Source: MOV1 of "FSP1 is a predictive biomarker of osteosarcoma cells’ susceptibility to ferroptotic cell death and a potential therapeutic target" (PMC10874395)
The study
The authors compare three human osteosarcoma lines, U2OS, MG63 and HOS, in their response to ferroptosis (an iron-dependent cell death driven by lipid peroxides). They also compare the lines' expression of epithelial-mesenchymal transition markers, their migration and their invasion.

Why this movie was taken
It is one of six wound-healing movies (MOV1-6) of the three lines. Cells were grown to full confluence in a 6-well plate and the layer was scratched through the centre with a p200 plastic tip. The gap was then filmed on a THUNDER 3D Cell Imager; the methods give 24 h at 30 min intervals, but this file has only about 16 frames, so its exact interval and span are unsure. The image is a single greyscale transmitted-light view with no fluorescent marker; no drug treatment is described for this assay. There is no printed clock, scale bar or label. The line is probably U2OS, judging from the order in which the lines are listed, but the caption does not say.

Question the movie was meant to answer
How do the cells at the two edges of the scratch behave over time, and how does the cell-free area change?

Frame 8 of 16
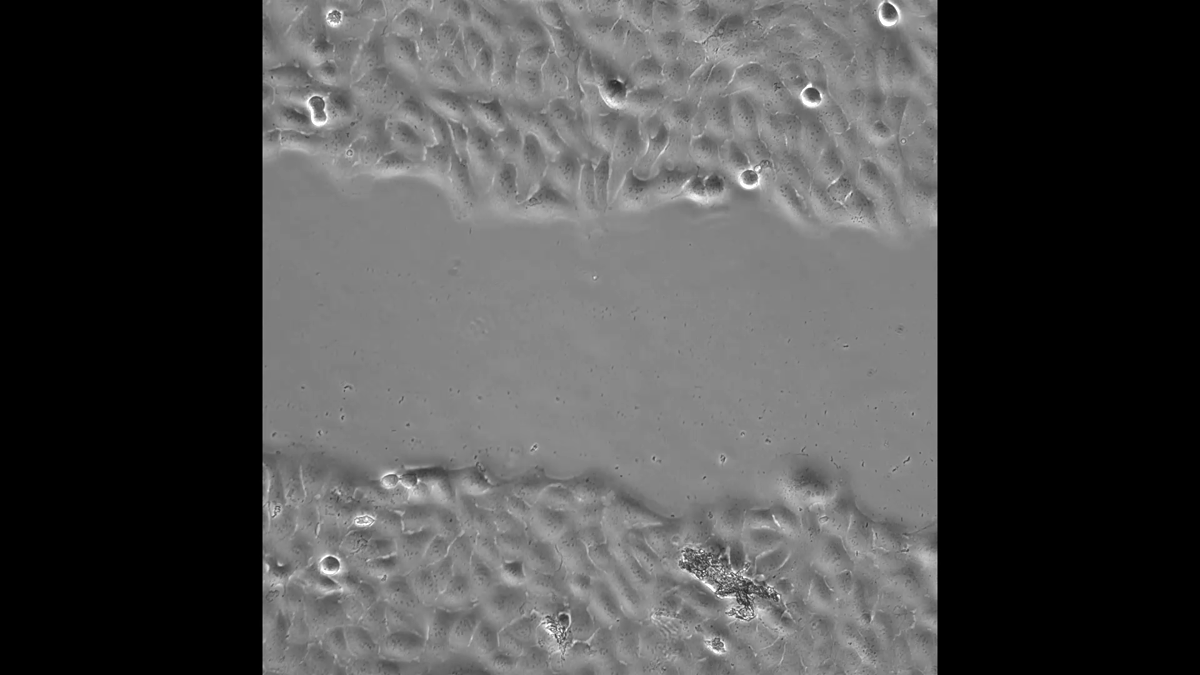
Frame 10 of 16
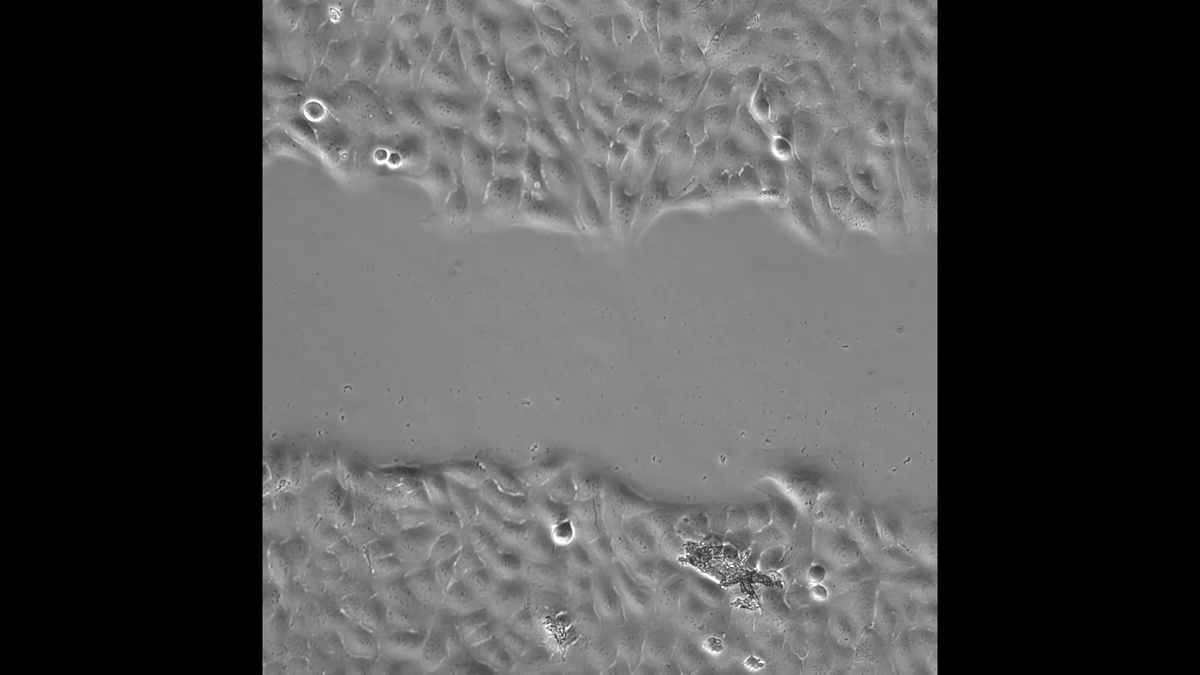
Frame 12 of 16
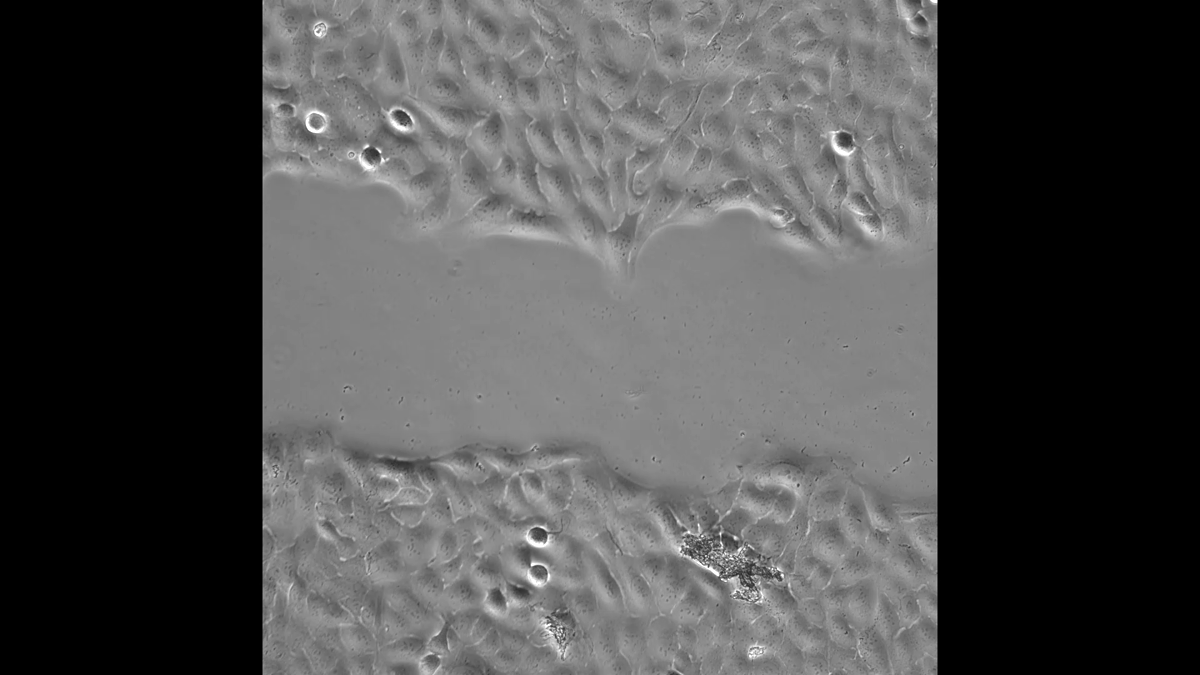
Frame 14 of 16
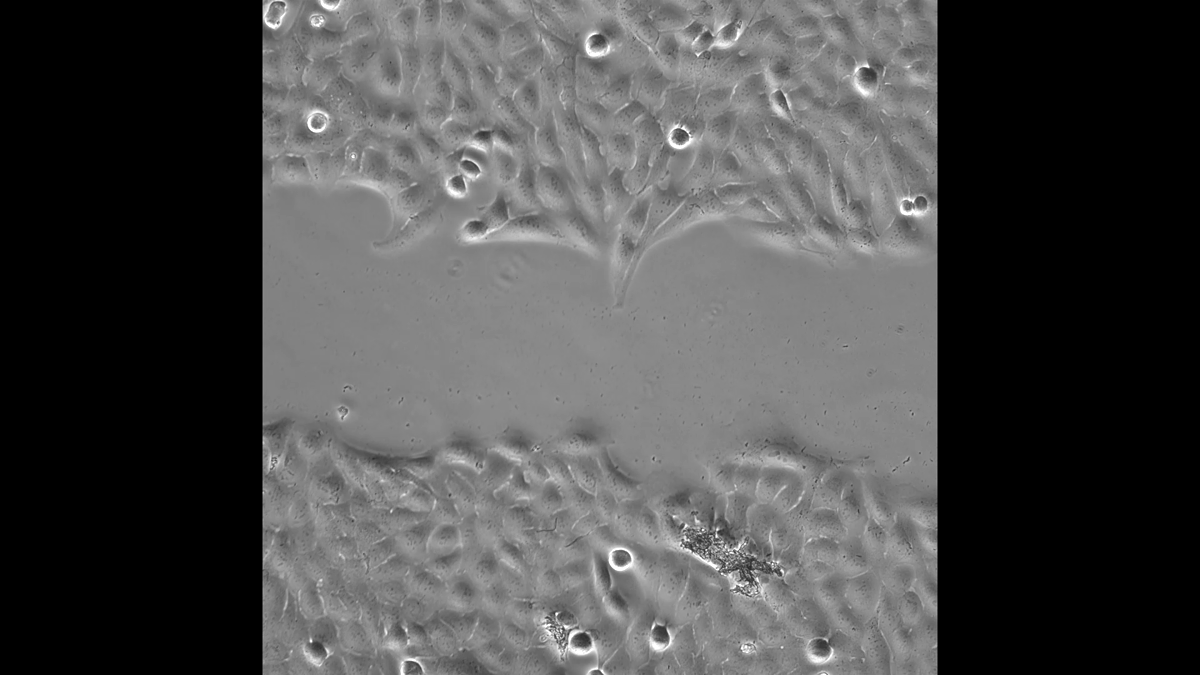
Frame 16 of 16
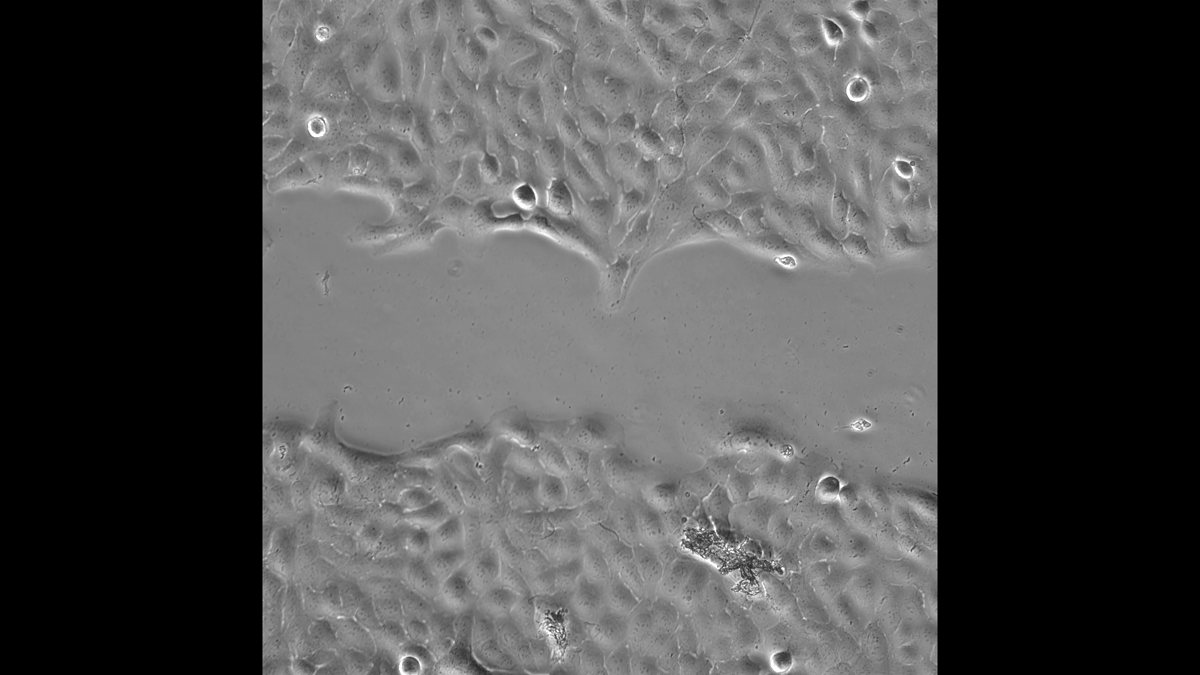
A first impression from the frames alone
Division and rounding coincide with arcs that form, hold and recoil. Seen: on the right, an edge cell rounds and gives way to two cells at frames 7-8, then a smooth arc with cells lying along it appears by frame 9, hardly advances for several frames, and moves forward after about frame 13. On the left, the arc draws back slightly and becomes thick and bright at frame 16 as two cells round behind it. Inference: the margin may carry tension that bends it into an arc when local traction fails and pulls it back when followers round. The delay on the right suggests that a lost edge cell changes margin shape for longer than mitosis itself. Two cases cannot show cause.

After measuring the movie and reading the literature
Rounding cells do not predict wound-edge arcs
In a scratched sheet of bone-cancer cells, hollow arcs of the edge appear near dividing cells and one slips back slightly, but in two films only 2 of 14 new arcs followed or coincided with a hand-listed rounding cell nearby, no more than chance, so a link is not supported though a weak or brief one is not excluded.

The proposed cause could not be tested: there are no reporters, force maps, cuts or division block. What can be tested is timing and frequency, and neither supports the link.

The events themselves are mostly there. On the right, an edge cell contracts in frame 7 and two bodies lie there in frame 8, with a second rounded cell at the coming apex. But the recess had begun: its depth rose from 1.5 px in frame 5 to 12.2 in frame 6, as the flank moved ahead, and reached 33 by frame 13. The apex was nearly still in frames 6-9, slow until frame 14, then caught up, partly because the flank swept across it. On the left, the arc retreats 6-8 px between frames 15 and 16 while a neighbouring stretch advances; drift is below about 1 px. Two cells are rounded just behind it. This is one event in the last frame.

I then counted in both U2OS movies. Nine of 23 lasting concavities existed at the first scored frame. Of the 14 that began later, 2 had a hand-listed rounding nearby in the same or two previous frames, where chance gives 3.55; 2 of 28 roundings were followed by a new arc. Looser automatic calls gave 8 of 14, where chance gives 7.94. Depth did not rise after rounding more than at random sites, although planted dents were detected. Retreats occurred in 10 of 162 windows near rounding and 25 of 606 elsewhere, p 0.29.

Some results point the other way. In MOV1 the edge lagged while cells rounded (p 0.002, n 22), and rounding sites were more concave in one subset (p 0.025). MOV2 did not repeat this. Automatic sites were already concave before rounding (p 0.04). Edge steps near rounding were slightly slower (p 0.069). A weak or brief effect therefore remains open; events were listed unblinded and frames are probably 1.6 h apart.

The best reading is a cohesive edge whose advanced points leave hollow stretches behind: 9 of 14 onsets were flank-led, 4 began with a lagging apex, and 1 was neither. Concave stretches later advanced faster, as reported in MDCK gaps, though regression to the mean could do this. Tension along such an arc should pull it forward, so the left recoil would need pull from behind or lost grip (inference).

The paper's Fig. 2B shows the arcs but measures only area; all four supplements were read.

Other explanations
(A) Rounding removes traction and leaves a recess that outlasts mitosis (about 15%). For: second rounded cell at the right apex in frame 8; MOV1 lag at rounding; a lower-left pair at x about 390-407 in frames 7-8 precedes a deepening recess (-12, -8, 0, 5, 8, 9, 18). Against: right onset precedes rounding; the lower-left recess is first scored at frame 6, though an automatic call lies near it; 2 of 14 arcs and 2 of 28 roundings fit; edge rounding at x 558 in MOV2 frame 7 leaves a flat edge.
(B) Followers that round pulled back the left arc at frame 16 (about 40% for that one event). For: same place and interval, thick bright edge, hole behind. Against: one event, last frame; retreats not significantly commoner near rounding.
(C) The left edge cells were themselves contracting or about to round (about 30% for that event). For: thick bright strip. Not separable.
(D) Actomyosin cable in the arcs (about 50%, compatible with the best explanation). For: smooth shape, tangential cells; stretches at least 9 px concave advanced 5.5 px more than the margin over two frames, n 153, against -2.1 for convex ones, n 147. Against: regression to the mean can give the same; no marker; by sign it does not explain recoil.
(E) Drift, focus or segmentation (about 3%). Drift excluded; recoil found by edge and ridge measures.

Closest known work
Nearest: PMC4510701 (opened at passages). In MDCK gaps, protruding stretches advance slowly and wait for neighbours, tissue-concave stretches carry cables and move faster, and a purse string can move the edge forward or back by local geometry; spontaneous wound curvatures show the same actin pattern. Same: arcs between points and late catch-up. Differs: markers, another cell type, no division tested in passages read; our right apex first stalled.
PMC12527913 (opened at passages): convex edges crawl, concave edges move by purse string, including natural gaps; division not covered in the passages returned.
PMC10482382 (opened at passages): actin cables at concave and adhesions at convex MDCK fronts.
PMC6110746 (opened at passages): followers pull on margin cells; stretch-induced protrusions retract after about 60 min. Relevant to pull from behind, without rounding.
Not opened, abstracts only: PMC4696517 and PMC7423972 (forces of mitotic rounding), PMC3053312 (crawling closes MDCK wounds).
Left as new: only the single left recoil beside rounding followers. I found no paper on that, in a search limited to open PubMed Central abstracts.

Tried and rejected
Two first segmentations were coarse or leaked through debris; the third was checked by overlay. A check gave no output and was rerun lighter as a check. MOV1 lag at rounding (p 0.002) was not accepted as general because MOV2 and automatic calls did not repeat it. Automatic calls gave faster advance over four frames after rounding (+5.3 against +0.7, p 0.019), opposite to the proposal; not accepted, being one of many uncorrected tests. Large lower-right retreats (-27, -34 px, frame 12) follow a floating object in the frame 11 edge and are artefacts. The automatic detector also marks bright edge halos and debris. I corrected an error of mine in the first version: the x 800 values for frames 5-8 are 206, 224, 233, 236.

